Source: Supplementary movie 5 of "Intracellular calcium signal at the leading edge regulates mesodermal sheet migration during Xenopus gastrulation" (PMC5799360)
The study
The authors image intracellular calcium in the leading edge mesoderm (LEM) of Xenopus laevis gastrulae, alter calcium with drugs, and examine how the cells move.

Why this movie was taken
It belongs to the calcium-chelation experiment. A dorsal marginal zone (DMZ) explant including the LEM was cut at early gastrula (st. 11–11.5), mounted on fibronectin-coated glass, and treated with BAPTA-AM (50 µM), a cell-permeable calcium chelator, added 30 min before imaging. The DMSO control is not in this file. Left: membrane-targeted RFP (grey), showing cell outlines. Right: the same field as the YFP/CFP ratio of the FRET calcium sensor YC-Nano3GS in pseudocolour; the ratio rises with calcium. No colour key is shown; warmer colours presumably mean a higher ratio. Speckle in the empty area is outside the tissue. Spinning disk confocal, 10x objective. The printed clock runs from 0 to 88 min over 23 frames, about 4 min apart if evenly spaced. No scale bar.

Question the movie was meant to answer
In an explant treated with the chelator, what do intracellular calcium and the tissue edge do over time, and where?

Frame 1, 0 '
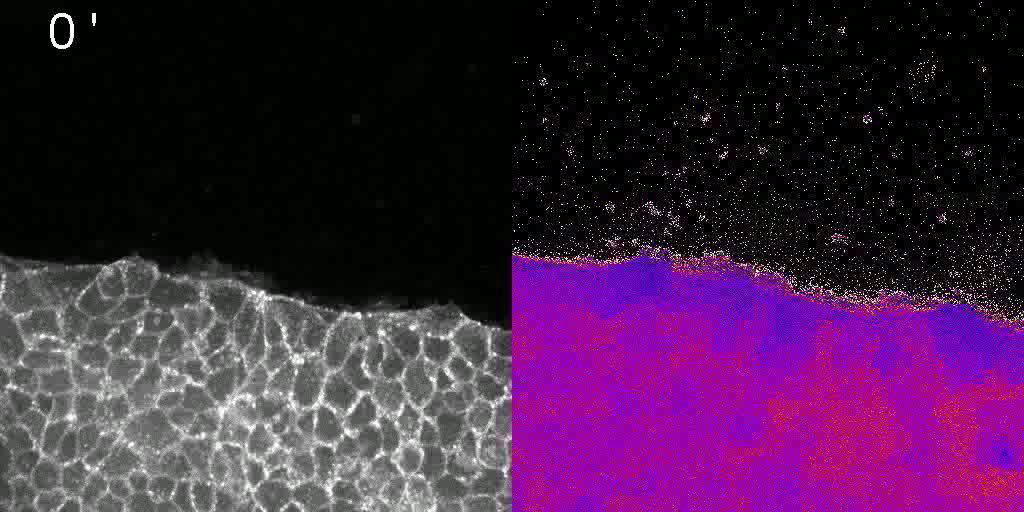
This explant carries the leading edge mesoderm, the sheet that in the embryo crawls along the fibronectin-coated blastocoel roof during gastrulation. In other work, its cells grip fibronectin through integrins, extend lamellipodia forward and stay joined by cadherins, so they advance as a group. Calcium could act on actin, myosin and adhesion turnover in that process. BAPTA-AM tests this: it crosses the membrane, esterases trap it inside, and it then binds free calcium, blunting brief rises in particular.

After 30 minutes in the chelator, the sheet is still cohesive. Membrane-RFP outlines closely packed polygonal cells with continuous contacts, and thin, faint membrane reaches past the front cells in places, probably lamellipodia on the glass. The drug has therefore not dissolved the tissue, but one frame cannot show whether it advances.

The calcium sensor reads low to moderate and fairly even, with no single cell flaring. The front rows read somewhat lower than cells farther back, which may reflect lower calcium, better drug access at the free edge, or a difference in tissue thickness. The speckled high rim at the very margin is unreliable, because ratios become noisy where the signal is thin. Without a pre-drug frame, how far calcium has fallen is unknown.

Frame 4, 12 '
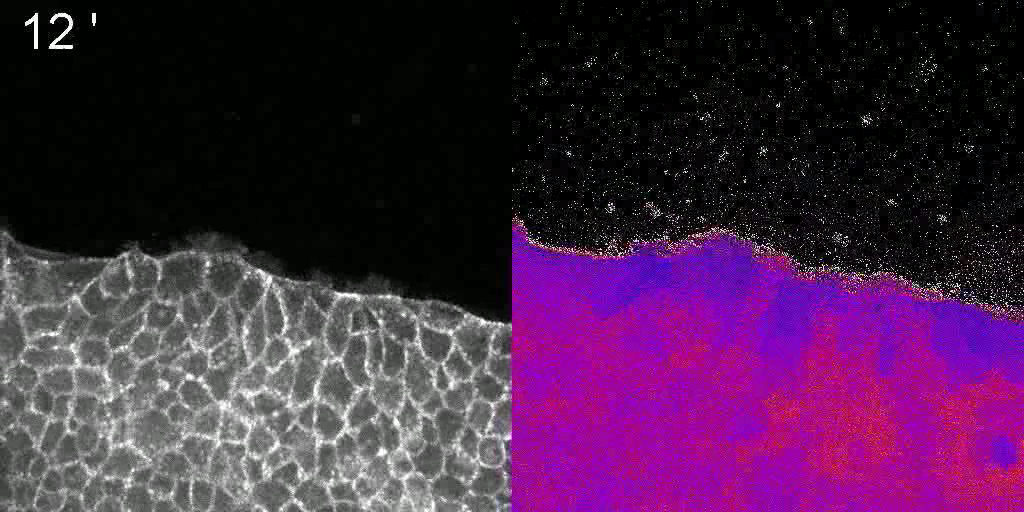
The chelated mesoderm can still crawl, though unevenly. Over 12 minutes the front pushes out by roughly a cell diameter or less in a few stretches, while the edge between them hardly moves. Averaged along the front this is about half a cell diameter, which is no slower than the first 12 minutes of the untreated explant filmed for the same study. Thin membrane sheets, probably lamellipodia, persist ahead of the bulging front cells, so protrusion continues with the chelator present. Where the edge instead forms a smooth, inward-curving arc between forward points, cortical actomyosin may be holding it under tension.

Several cells just behind the front have lengthened toward the free edge, while deeper cells have shifted little. Front cells are probably pulling on followers through intact junctions, stretching the sheet more than carrying it forward.

No cell shows a clear calcium rise at these 4-minute intervals. Briefer spikes could be missed, but in the untreated explant, filmed at the same interval, front cells flare in every one of these frames, so the silence here fits effective buffering. The low-ratio zone moves out with the bulging front, and an isolated low-ratio spot deep in the tissue persists, suggesting stable differences between cells, perhaps from uneven chelator loading, rather than transients.

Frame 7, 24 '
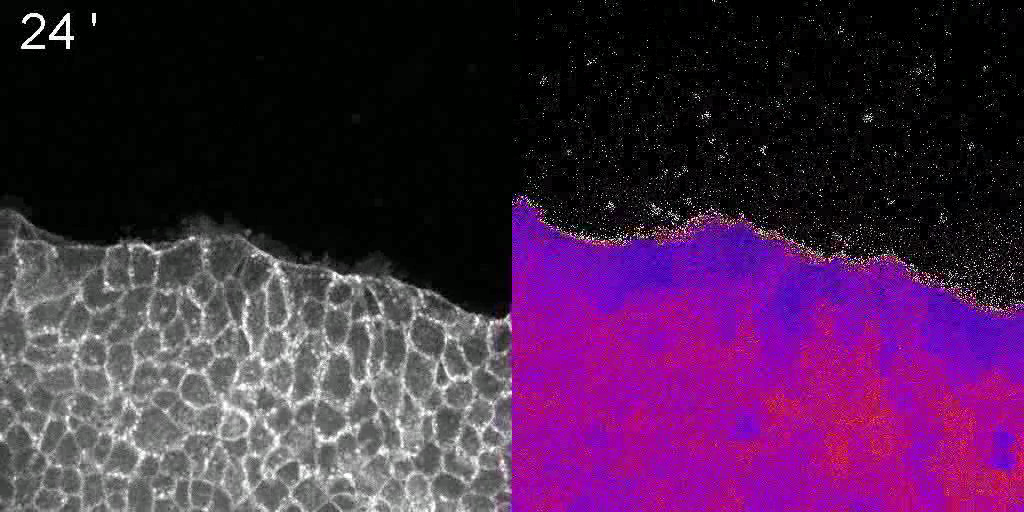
The chelated front keeps creeping, but each stretch gains less than a cell diameter in 12 minutes, and the gain is again uneven. The cells at the forward points move most. One bulge on the sloping part of the front has grown more distinct, and the edge beyond it now curves inward, so the margin is becoming more scalloped. Lamellipodia-like membrane still fringes the bulges, while the smooth arcs between them show little of it. This fits local traction at the points working against tension along the arcs, though patchy adhesion to fibronectin could also do it.

The sheet shows no gaps, and cells behind the bulges remain elongated toward the edge, so junctions are still bearing the pull.

Calcium stays quiet: no cell flares. Low-ratio patches move with the front cells, and the deep low-ratio spot hardly shifts. A second, fainter deep spot has become clearer, possibly as a low-ratio cell comes into focus. These patches look like lasting cell-to-cell differences, not signalling events.

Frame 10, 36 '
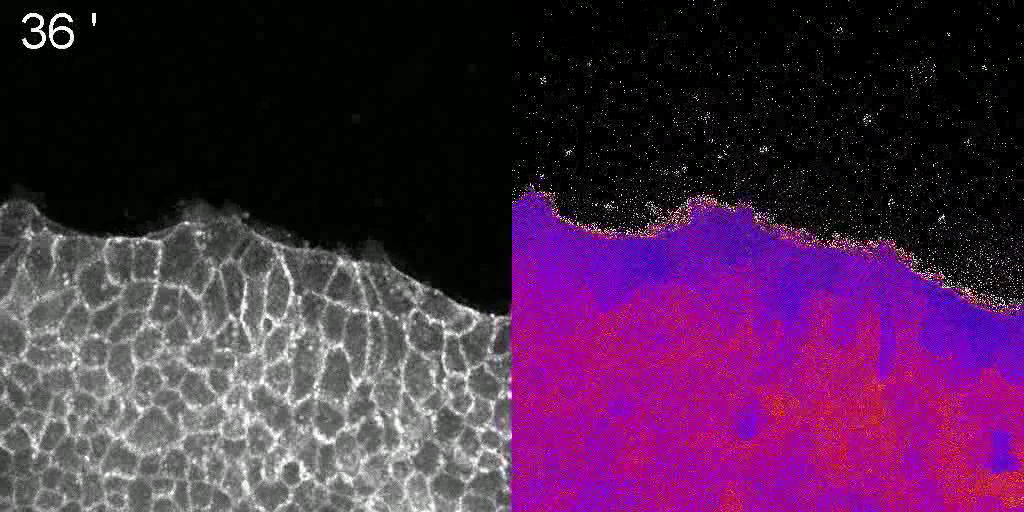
The chelated mesoderm keeps creeping, and traction still seems concentrated at a few forward points. In these 12 minutes those points gain about half a cell diameter. The smooth arc between two of them gains about a third, so the margin becomes more scalloped, and the far low end of the front hardly moves. Lamellipodia-like membrane still caps the points and is sparse along the arcs. Cells behind the central and sloping bulges are longer toward the edge, while the deepest rows shift little, which supports stretching of a still-connected sheet.

No cell flares. The low-ratio front zone travels with the tissue, and it has become deeper from edge to rear since the start because its leading side outruns its rear border. A narrow low-ratio strip behind the sloping bulge sharpens gradually where the cells are elongated. It may be a stretched low-ratio cell, or a change in thickness there. Both deep low spots persist in place, the fainter one now standing out clearly from its surroundings, so each probably marks a lasting difference between cells. Most of the deeper tissue steps up slightly together at 32 minutes, which looks more like a shift in the sensor reading than a signal in particular cells.

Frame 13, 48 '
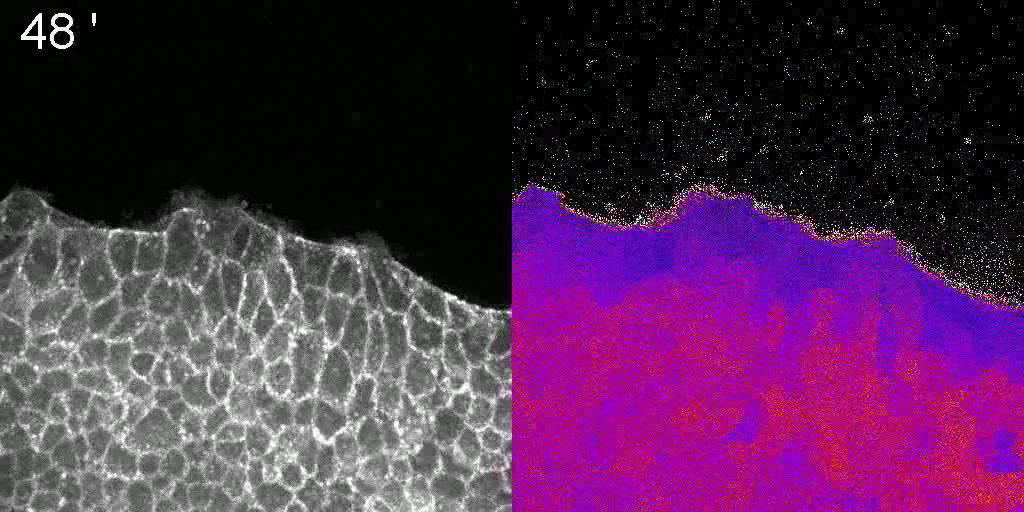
The chelated mesoderm keeps moving, a little more slowly, with the forward points gaining roughly a third of a cell diameter in these 12 minutes. The central arc keeps pace with them, so its cells may be carried along, since they show little lamellipodia-like membrane. The sloping bulge gains most, about half a cell diameter, and has become a clearer shoulder, still fringed with thin membrane; the cells behind it are longer and narrower toward the edge. That fits continued traction at this point, passed back through junctions that show no gaps. The low end of the front advances little.

The front rows stay low in calcium ratio while they move. At 44 minutes, one roughly cell-sized patch many rows behind the front reads higher, with a second, weaker one deeper still; both are back near their surroundings by 48. Because the larger patch is coherent over about a cell's area, it may be a brief calcium rise that escaped buffering, though it is only a small fraction of the flares seen at the front of the untreated explant. The edge shows no visible response. The strip behind the shoulder and the two deep low spots all persist, as expected for lasting differences between cells or in local thickness.

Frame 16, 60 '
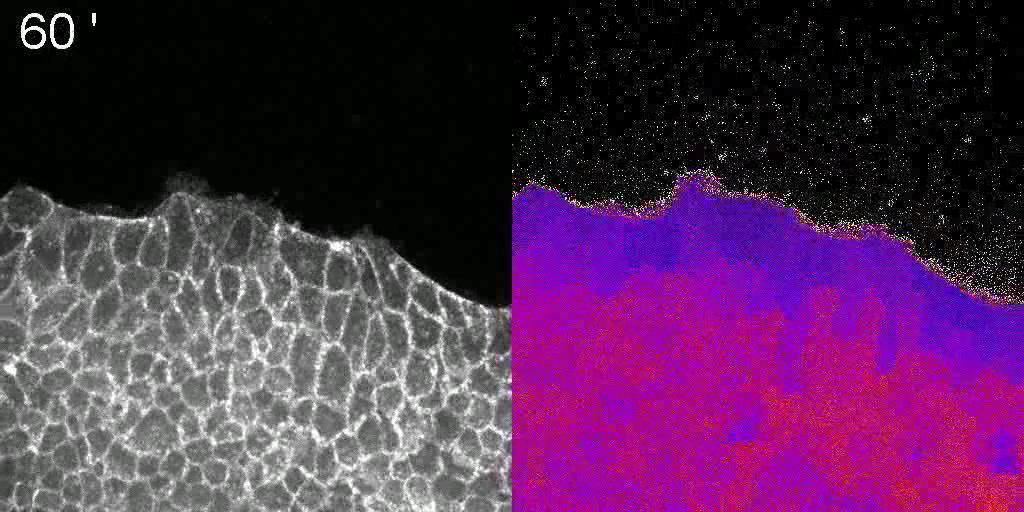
The chelated mesoderm still advances in steps of protrusion and then cell body. The central point now narrows to a tip: thin membrane, probably a lamellipodium, spreads from its flank by 52 minutes, and thicker cell body follows by 60, for a gain of nearly half a cell diameter. The cell beneath is long and wedge-shaped, as expected if it pulls and is pulled on.

The neighbouring arc advances just as far. A faint membrane sheet, probably a lamellipodium, has begun to spread ahead of its smooth edge by 56 to 60 minutes, so its cells are probably crawling themselves as well as being towed by attached neighbours. The farther forward point and the low end of the front barely move, so traction is not equal among the points. No gaps open.

A few rows behind the tip a cell divides: its outline is rounded at 56 minutes and pinched in the middle by 60. Chelation at this level therefore does not stop this cell from rounding and furrowing, and the sensor shows no rise there at these intervals.

No cell flares, and the tip extends without a detectable calcium rise. The narrow low-ratio strip behind the shoulder persists; a stretched low-ratio cell or local thickness remains plausible.

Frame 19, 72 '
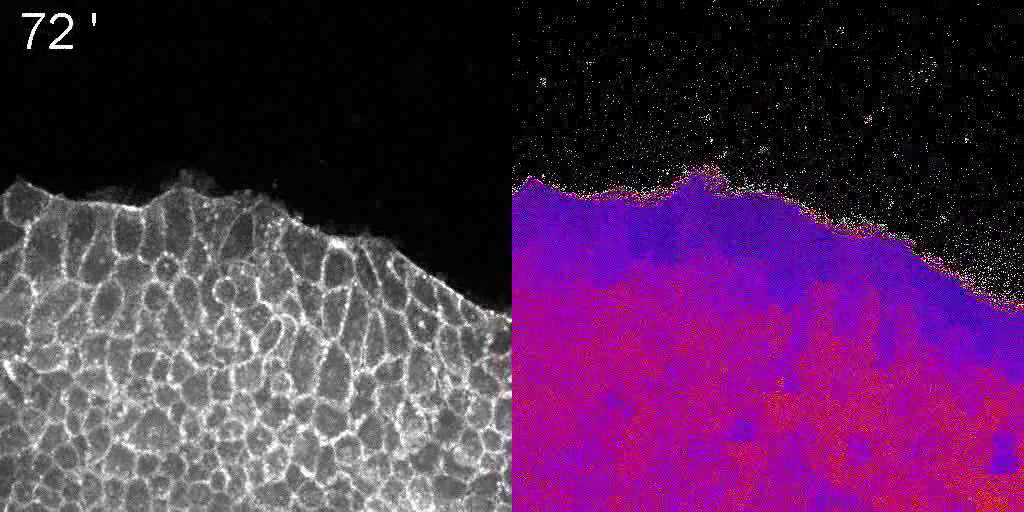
The chelated mesoderm's lagging arc is catching up with its forward points. Its cells gain about half a cell diameter while the central tip, still fringed with thin membrane, barely advances, so this part of the margin flattens. The faint membrane sheet ahead of the arc, probably a lamellipodium, is now broader and clearer, which supports these cells crawling for themselves. The low end of the front instead appears to slip back slightly by 64 minutes and regains only part of that by 72, perhaps from local loss of grip or recoil under tension.

A few rows behind the front, the cell that was furrowing at 60 minutes has become two separate small round daughters by 64, lying one ahead of the other along the direction of advance. Cytokinesis thus completes in the chelator. Other small circular outlines nearby could be rounding cells or a change of focus; the sheet opens no gaps.

The front stays low in calcium ratio as the arc protrudes. At 64 minutes one deep, roughly cell-sized patch reads higher, then fades by 68. As at 44 minutes, this may be a brief rise that escaped buffering, with no visible effect on the edge, though noise remains possible.

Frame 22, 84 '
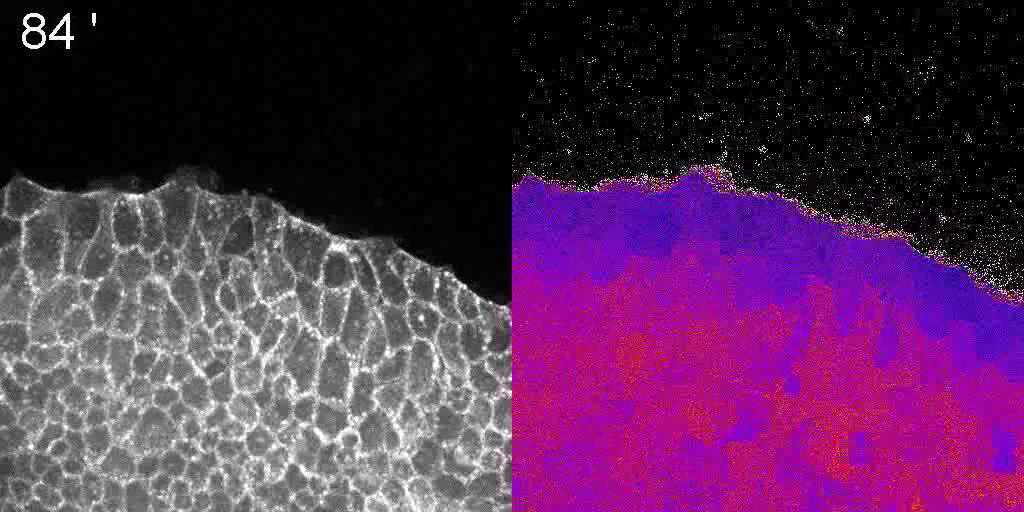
The arc keeps catching up in the chelated mesoderm, consistent with its cells doing their own crawling. Its edge gains roughly a third of a cell diameter, with lamellipodia-like membrane still ahead of it, while the cell body at the central tip hardly advances and its thin membrane broadens. The shoulder on the slope is nearly stationary. The low end, which had slipped back, moves outward by about a third of a cell diameter, so the slip was not lasting detachment; its cells probably regained grip or were drawn forward by neighbours. Traction therefore seems to shift among sites.

The two daughters of the recent division stay in contact, with bright membrane between them, and lose their round outlines as they are fitted back among polygonal cells. Division and re-spreading therefore go on within the sheet without opening it.

The front rows stay low in calcium ratio as they move. Several rows back, a diffuse patch reads slightly higher from 76 to 84 minutes. Its slow, modest change looks less like a spike than a small calcium rise or sensor drift. Deeper still, a cell-sized patch reads higher at 80 minutes only and is back down by 84, resembling the brief rises at 44 and 64. The edge shows no distinct response to either.

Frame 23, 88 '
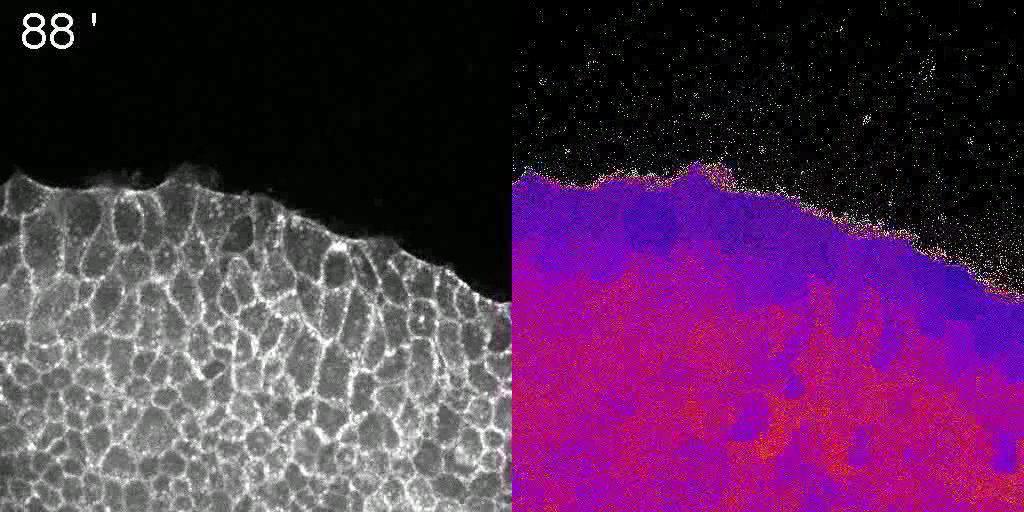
The chelated mesoderm keeps its hold on the glass and its thin protrusions, and in these last 4 minutes it goes on creeping at its recent slow pace. The arc gains most, about a fifth of a cell diameter, with lamellipodia-like membrane still ahead of it and around the central tip, while the shoulder does not move. The sheet is unbroken, with elongated cells behind the front.

The diffuse, slightly higher patch several rows back has largely faded, so steady sensor drift now looks less likely; a small, short-lived calcium rise or noise remains possible. A patch beside the fainter of the two older deep low-ratio spots reads somewhat higher, but one frame cannot establish a rise, and the edge shows no response.

Across the movie, the front crept forward unevenly with a persistently low ratio and no clear calcium spike, whereas the untreated explant shows flaring front cells in every frame. Large calcium rises, at least any lasting minutes, therefore seem unnecessary for residual crawling here. The chelated front advanced about two and a half to three cell diameters in 88 minutes and the untreated one nearly twice as far, which fits slower migration after chelation, but one explant of each without the vehicle control cannot prove it.

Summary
Leading edge mesoderm crawls on fibronectin as a cohesive sheet, and in this explant BAPTA-AM should buffer intracellular calcium throughout. The cells stayed joined and the front kept creeping. Most stretches gained about three cell diameters over 88 min, while the low end gained about one. The forward points made roughly half their advance by 24 min; the arc between them made only a quarter of its advance by then.

Protruding points led until 48 min, and cells behind the shoulder lengthened toward the edge, probably through traction passed along junctions. From about 56–60 min lamellipodia-like membrane spread ahead of the lagging arc, which caught up while the central tip nearly stalled. One cell behind the front divided at about 60 min and its daughters rejoined the sheet.

The sensor showed no strong flare, only weak patches deep in the tissue at 44, 64, 76–84, 80 and 88 min. The low-ratio front band deepened steadily until about 72 min. A narrow low-ratio strip behind the shoulder and two deep low spots persisted throughout.

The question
The chelated explant shows no clear calcium transient at its front in any frame. In the study's untreated DMZ explant, filmed at the same interval, one to six front patches flare in every frame, so the frame interval alone does not explain the silence. The front is lower in ratio than the tissue behind at every time.

The edge advances unevenly and slows, from about half a cell diameter per 12 min at first to about a quarter after 48 min. The shoulder changes little after 60 min and the low end slips and recovers. The untreated front starts at the same pace but keeps it or speeds up, going nearly twice as far in all. None of the motion here coincides with a detected calcium rise at the edge.

This fits BAPTA suppressing transients and weakening sustained migration. It is one explant of each, and without the DMSO control or pre-drug frames the movies cannot show that resting calcium fell or that the drug caused the slowing.

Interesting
The low-ratio front band deepens from about one and a half cell diameters at 0 min to nearly three by 72 min, then holds. Its rear border moves forward with the cells there, so the low ratio does not spread backward through the sheet; the same front territory is drawn out, probably by stretching or by cells inserting from below. Why front cells read low is unknown: less free calcium or a thinner sheet would both fit. A calcium-insensitive FRET control with z-stacks would separate these.

The arc begins visible protrusion late, as the neighbouring tip stalls. Leadership may pass between front cells, perhaps through tension. Confidence is moderate, from one explant. Traction force microscopy, or laser cuts along the arc, would test it.

A cell rounded, furrowed and split in two in the chelator, with no rise in its ratio at these intervals. Buffering that leaves no visible transients therefore still permits cytokinesis, at least in one cell, though a brief or local signal could be missed. Faster imaging of dividing cells, with and without the drug, would test it.

